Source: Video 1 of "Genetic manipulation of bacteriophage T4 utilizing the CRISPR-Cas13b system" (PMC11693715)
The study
The authors use the RNA-targeting Cas13b system to select edited bacteriophage T4, making gene deletions, point mutations and a fluorescent-reporter insertion.

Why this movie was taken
To follow infection in single cells. E. coli MG1655 PRNA1::tdCherry, which make red tdCherry in the cytoplasm, were mixed with phage T4Δβ-gt∇mVenus at an MOI of 1 and spread on an LB agarose pad at 37°C. The phage carries the yellow fluorescent protein gene mVenusNB in place of its early gene β-gt, so the YFP signal (shown green) reports phage-encoded expression. Three panels show the same field, left to right: tdCherry, YFP, merged. A white arrow marks one position in each panel, probably the cell followed in the paper's figure. 100× objective; images were taken every 2 min for 2 h, starting about 20–25 min after mixing. The file has 50 frames; no clock or scale bar is visible in the frames supplied.

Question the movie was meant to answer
How do the red and yellow signals, and the shape and number of cells, change over time in bacteria exposed to this phage?

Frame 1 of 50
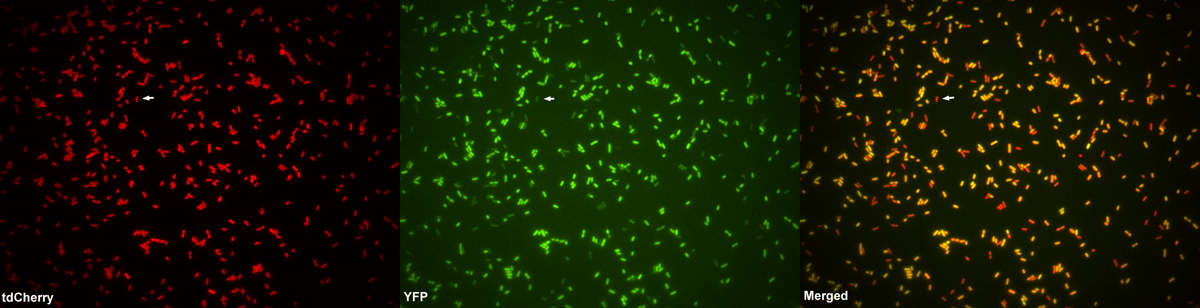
T4 infection is already well advanced in most of these E. coli. Each bacterium carries tdCherry in its cytoplasm, made from its own chromosome, which marks intact cells whether or not they are infected. T4 binds the cell surface with its tail fibres, injects its DNA and uses the host RNA polymerase to transcribe its early genes. It then shuts down host gene expression, degrades the host chromosome, and builds new virions until holin and endolysin burst the cell, typically 25–30 min after infection at 37°C. Here mVenus replaces the early gene β-gt, so YFP reports that phage DNA has entered and is being expressed.

About 20–25 min after mixing, most cells hold both proteins, with YFP levels that differ between neighbours, probably reflecting differences in infection time or phage number per cell. A minority, including the arrowed cell, show tdCherry with little YFP. This mix is expected at MOI 1, where random adsorption should leave roughly a third of cells without a phage, although some may be newly infected. Many YFP-positive cells look short and stubby, consistent with halted growth. The movie will test whether they lyse, and whether the YFP-poor cells divide or become infected by released phage.

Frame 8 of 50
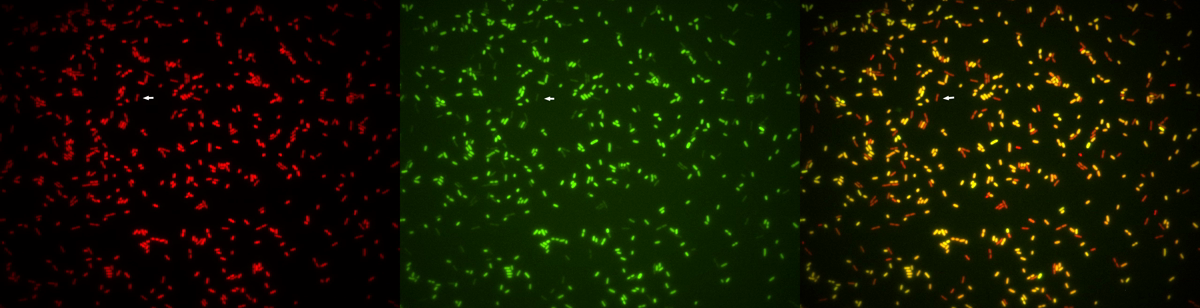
The population is splitting into two physiological states. The YFP-poor cells are still growing: over about 14 min these rods lengthen by roughly a quarter, and the arrowed cell by about a third, while staying dim, so they are probably uninfected. Their faint YFP declines slightly, so it is more likely autofluorescence or spill-over from tdCherry than phage expression. The YFP-bright neighbours have kept their short length, as expected when T4 has shut off host gene expression and diverted the cell to making phage.

In these infected cells YFP and tdCherry both hold level, and their ratio does not change; the brighter YFP in the merged view comes from its display scaling. A steady level fits a reporter in an early-gene position that was made soon after DNA entry and is no longer accumulating, with no clear sign of bleaching in either protein. It also argues that most of these infections began well before the movie.

No wave of lysis is visible, and nearly all the bright cells keep both proteins. At roughly 35–40 min after mixing they have outlasted the usual 25–30 min. A slowed phage cycle could explain this, as could T4 lysis inhibition, in which a second adsorbing phage blocks holin; very late infection fits less well, but the frames cannot settle it.

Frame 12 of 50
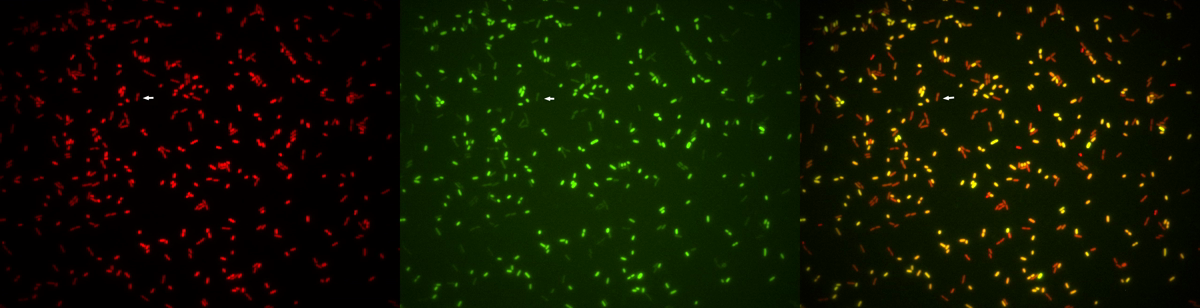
The first infected cells are now bursting in large numbers. YFP-bright cells disappear one after another, each usually losing tdCherry and YFP together within one 2-min interval. This fits T4 lysis: holin opens the inner membrane, endolysin degrades the peptidoglycan, and the cytoplasm spills out with the new phage. The losses begin with scattered cells and part of one chain, then accelerate from a few to several dozen per 2 min, and a tight row of bright cells is almost gone by the end. At about 42–47 min after mixing, this is late for T4, so a slowed cycle and lysis inhibition both remain possible.

Lysis is selective. YFP-poor rods survive beside burst neighbours and keep lengthening; some have constricted or separated, and the arrowed cell remains intact. They are now exposed to released phage. By the last frames a few of them, including the arrowed cell, have stopped lengthening and show the first very faint rise in YFP, probably infected by the earliest bursts or by phage left from mixing.

Several cells with the highest YFP relative to tdCherry have not lysed, so strong reporter expression does not by itself predict early bursting.

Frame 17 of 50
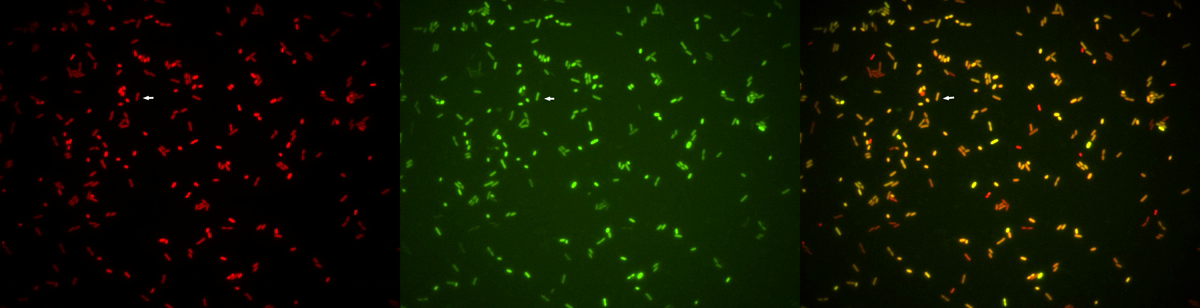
A second round of infection is now starting in the bacteria that escaped the first. Lysis of YFP-bright cells is still at its height in the first 2 min, then tapers over about 8 min. While it tapers, the formerly YFP-poor rods gain YFP: the arrowed cell is among the earliest, and most others begin about 6 min after the peak of bursting, rising steadily from faint levels. Virions released by burst neighbours have probably adsorbed to them and injected DNA, and the reporter in the early β-gt position is quickly expressed. Leaked mVenus is an unlikely source because intact envelopes exclude it, and spill-over would need a matching tdCherry rise, which is not seen. Delayed expression from an earlier infection remains possible, especially for the earliest cells.

These rods keep their long shape, and the arrowed cell, which stopped lengthening shortly before its YFP appeared, barely lengthens further, consistent with T4 halting growth. Infection is uneven: some small clusters remain dim, and a few compact tdCherry-positive cells show almost no YFP, perhaps through later or failed infection. Some first-round bright cells still have not lysed.

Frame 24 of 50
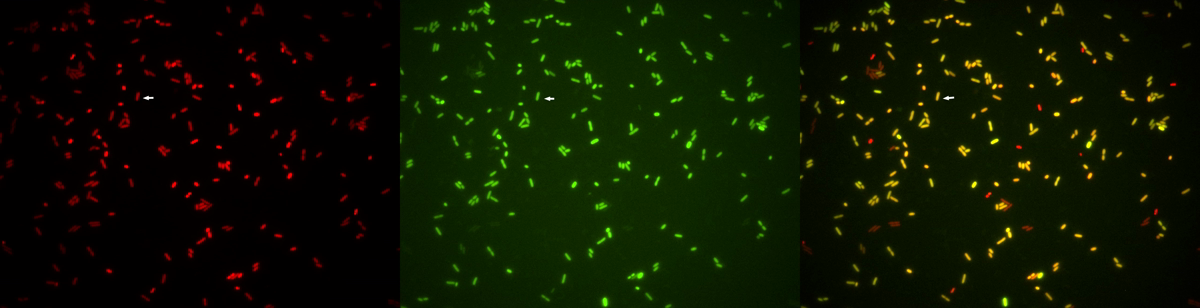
Infection is now near-complete among the cells that escaped the first round, and they are in the expression phase before any second burst. YFP climbs steeply for about 8 min and then more slowly, while the rods, including the arrowed cell, barely lengthen or divide. This fits T4 gene expression replacing host growth. One rod goes from almost no YFP to strongly positive in roughly 8 min without a matching tdCherry rise, which supports new phage expression over spill-over.

Infection is decided cell by cell: in the dim clusters, single members turn on YFP while touching sisters stay dark, probably because few virions reach each cell by diffusion.

Only scattered cells burst, many of them short first-round cells. The second-round rods mostly remain intact about 20 min after their YFP began rising, which is plausible for a normal latent period. The compact tdCherry-bright, YFP-poor cells neither grow nor gain YFP, so they may be dormant, damaged or non-productively infected.

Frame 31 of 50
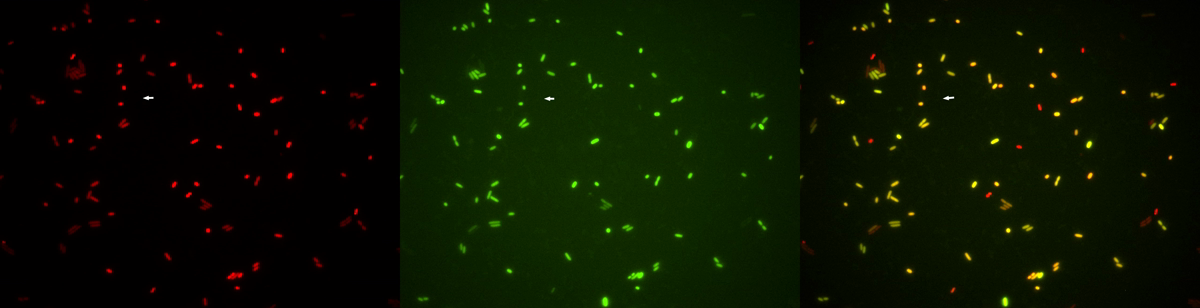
The second burst has arrived. The arrowed cell loses tdCherry and YFP together within the first 2 min, as expected if holin and endolysin have opened the envelope. Many other second-round rods follow over the next 8–10 min, then losses slow. The arrowed cell bursts about 24 min after its YFP began rising, and the other second-round rods seen so far at similar delays, which matches T4's usual latent period once a few minutes are allowed for DNA entry and reporter expression. Pad conditions therefore do not seem to slow T4 much. The first-round cells had already reached a steady YFP level when filming began yet took another 20 min or more to burst, so lysis inhibition or a slow start before filming explains their delay better than late adsorption.

A third round is starting in the last dim rods. Two separate dim pairs begin to gain YFP just as the burst opens, so they were probably infected by the scattered earlier bursts. In one cluster, YFP-bright sisters burst while their dim neighbours survive and gain YFP a few minutes later, probably from the newly released virions.

Some YFP-bright cells, mostly compact, still persist, perhaps lysis-inhibited or failing to lyse. Most compact tdCherry-only cells persist without YFP, consistent with being dormant or non-permissive, but one loses its tdCherry over about 4 min without ever showing YFP, so its envelope probably failed without visible phage expression.

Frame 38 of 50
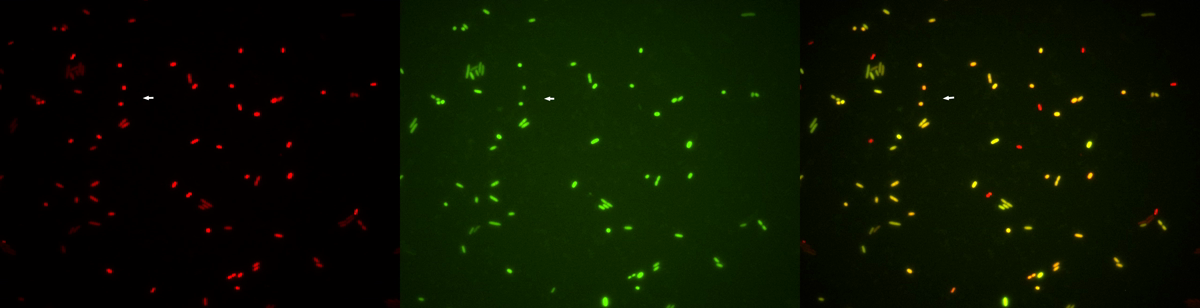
The third round now spans both expression and the first bursts. Two pairs of rods that turned on YFP soon after the second burst began start to lyse: in each pair one rod bursts while the touching partner remains, roughly 22–26 min after their YFP began rising. Holin timing therefore varies even between sisters that were infected almost together.

Other rods are still in the expression phase. In the mixed cluster, one YFP-bright sister bursts early and most of the rest disappear together within one later 2-min interval, leaving one. The dim siblings touching them turn on YFP, starting just before that larger loss, and are clearly positive by the end. A pair near the edge of the field and a group of rods near the centre rise over the same period. Their tdCherry does not rise with it, so this is new phage expression, probably from virions released close by in earlier bursts.

Few susceptible hosts remain. One dim cluster is still largely YFP-poor, although a single member has begun to gain YFP.

The compact YFP-bright cells mostly persist, which fits prolonged lysis inhibition or a stalled infection. Most tdCherry-only cells stay dark despite repeated nearby bursts, strengthening the case that they are non-permissive or inactive. One compact, YFP-poor cell that had not grown does begin to gain YFP slowly, so not all such cells are refractory.

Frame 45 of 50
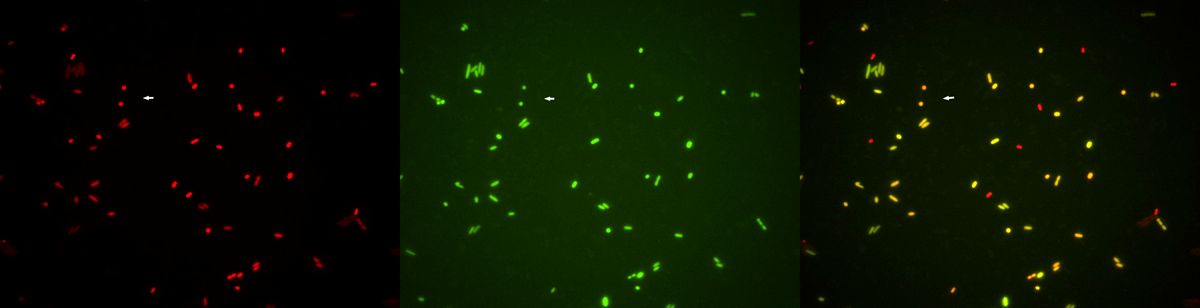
Third-round bursting continues, a few cells at a time. The surviving partner of an earlier-split pair goes within the first 4 min, and part of the group of rods near the centre disappears within the first 6 min. Two touching sister rods near the edge of the field outlast them, then lyse one after the other over the last 4 min, about 30 min after their YFP began rising. Their near-matching timing suggests that they were infected almost together, with holin then triggering separately in each. Other YFP-positive cells, including two near the arrow, burst singly.

In the formerly mixed cluster the last early-lit sister bursts, while its later-lit rods keep gaining YFP without clearly lengthening or bursting. A dim rod at the edge of the field also turns on YFP. The largely YFP-poor cluster loses its one bright member about 20 min after that member turned on; the others stay dim and have kept lengthening, so they were probably uninfected until now, though newly infected or refractory cells cannot be excluded.

One small infected cell swells at one pole but keeps both proteins. Its wall is perhaps locally weakened while the membrane still holds. Most compact YFP-bright cells persist, as do the tdCherry-only cells. The one compact cell that had begun to gain YFP keeps rising slowly.

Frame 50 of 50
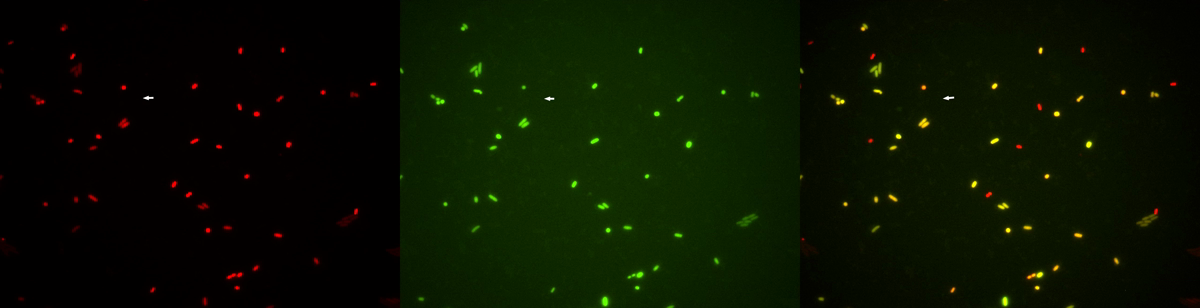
The third round is now moving from expression to lysis, while the last sizeable YFP-poor cluster enters a fourth. The formerly mixed cluster starts to burst, losing two of its rods singly over about 6 min, roughly 24–30 min after they turned on YFP. The YFP-poor cluster gains YFP along most of its length within about 6 min, so it was unreached or newly infected rather than refractory. YFP appears there about 6 min after one of its own members burst and before the adjoining bright rod bursts, so that member is the likeliest source of the virions.

Several other YFP-positive cells lyse one by one. The polar-swollen cell lasts most of the interval, then disappears, consistent with a weakened wall finally failing. A round, YFP-positive cell near the arrow also bursts, so some persistent compact cells are delayed rather than permanently stalled.

The movie ends with far fewer cells: mostly compact YFP-positive holdouts, about ten tdCherry-only cells and a few dim rods at the edges, showing that phage spread has removed nearly all the growing bacteria. The tdCherry-only cells have not faded: several isolated ones hold about twice the tdCherry they had at the start. That fits continued synthesis or maturation of the protein in cells that do not grow, so they need not be dead.

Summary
T4 spreads through this E. coli population in successive, increasingly staggered rounds of infection. Phage DNA drives mVenus expression and stops host growth; lysis then empties the cell, and the released virions probably infect nearby survivors. Times are from movie start, at 2 min per frame; add 20–25 min for time since mixing.

- 0–14 min: most cells already hold a steady level of YFP and stay short, while YFP-poor rods, including the arrowed cell, lengthen.
- About 16–28 min: first-round cells burst in large numbers, with a peak at 22–24 min, usually losing both proteins together.
- About 22–46 min: surviving rods stop growing and gain YFP, most of them from about 28 min.
- About 46–58 min: these rods burst, the arrowed cell by 48 min.
- About 48–74 min: the last dim rods gain YFP in a third round.
- About 70–98 min: third-round rods burst singly or in small groups, while a last YFP-poor cluster turns on about 6 min after one of its own members bursts.

Few cells remain at the end, mostly compact holdouts, some with YFP and some with tdCherry only.

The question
The movie answers this clearly in kind, but only partly in numbers. In newly infected rods YFP rises without a matching tdCherry rise, then both disappear together at lysis. YFP-poor cells elongate and some divide; YFP-positive cells largely stop growing. Cell number falls steeply despite early division, from well over 300 separate cells or clumps to about 50. Frames 1–12 show the two states and first burst, 12–24 the second round of expression, 24–31 the arrowed cell's lysis, and 31–50 the later rounds. In second-round rods that could be followed, lysis comes about 26 min after YFP begins to rise, mostly 22–30 min. Virions are not visible, so transmission is inferred. Without an uninfected control, and with display-scaled video, absolute expression levels and small drifts in either signal cannot be determined.

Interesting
1. Compact YFP-bright cells outlast repeated bursts. Lysis inhibition by superinfecting phage would explain this, as would stalled infection; in stationary-phase E. coli, T4 can make some of its enzymes and then pause in a reversible "hibernation" (PMC5014867). Persistence is clear and the cause uncertain, though at least one round holdout eventually bursts. Test an rI mutant phage, which cannot maintain lysis inhibition, vary MOI, and compare growing with stationary-phase hosts.

2. Some tdCherry-bright cells neither grow nor gain YFP beside bursting neighbours. They could be dormant, damaged, receptor-poor or blocked after DNA entry. Their tdCherry rises, about twofold in several, so they need not be dead, although protein maturation could contribute. The group is mixed: one such cell loses its tdCherry without ever showing YFP, and one compact YFP-poor cell slowly gains YFP late. I am confident of the phenotype but not its cause. Label phage DNA to test adsorption and entry, add a viability dye, and see whether survivors regrow in fresh medium without phage.

3. The first burst comes late, about 35–50 min after mixing, while the arrowed cell bursts about 24 min after its YFP rises. First-round YFP was already steady when filming began, which argues against late adsorption and favours first-round lysis inhibition or a slow start before filming; confidence is moderate because the first infections were not seen starting. Image from mixing, synchronise adsorption, and measure YFP-onset-to-lysis time per cell, with wild-type and rI mutant phage.

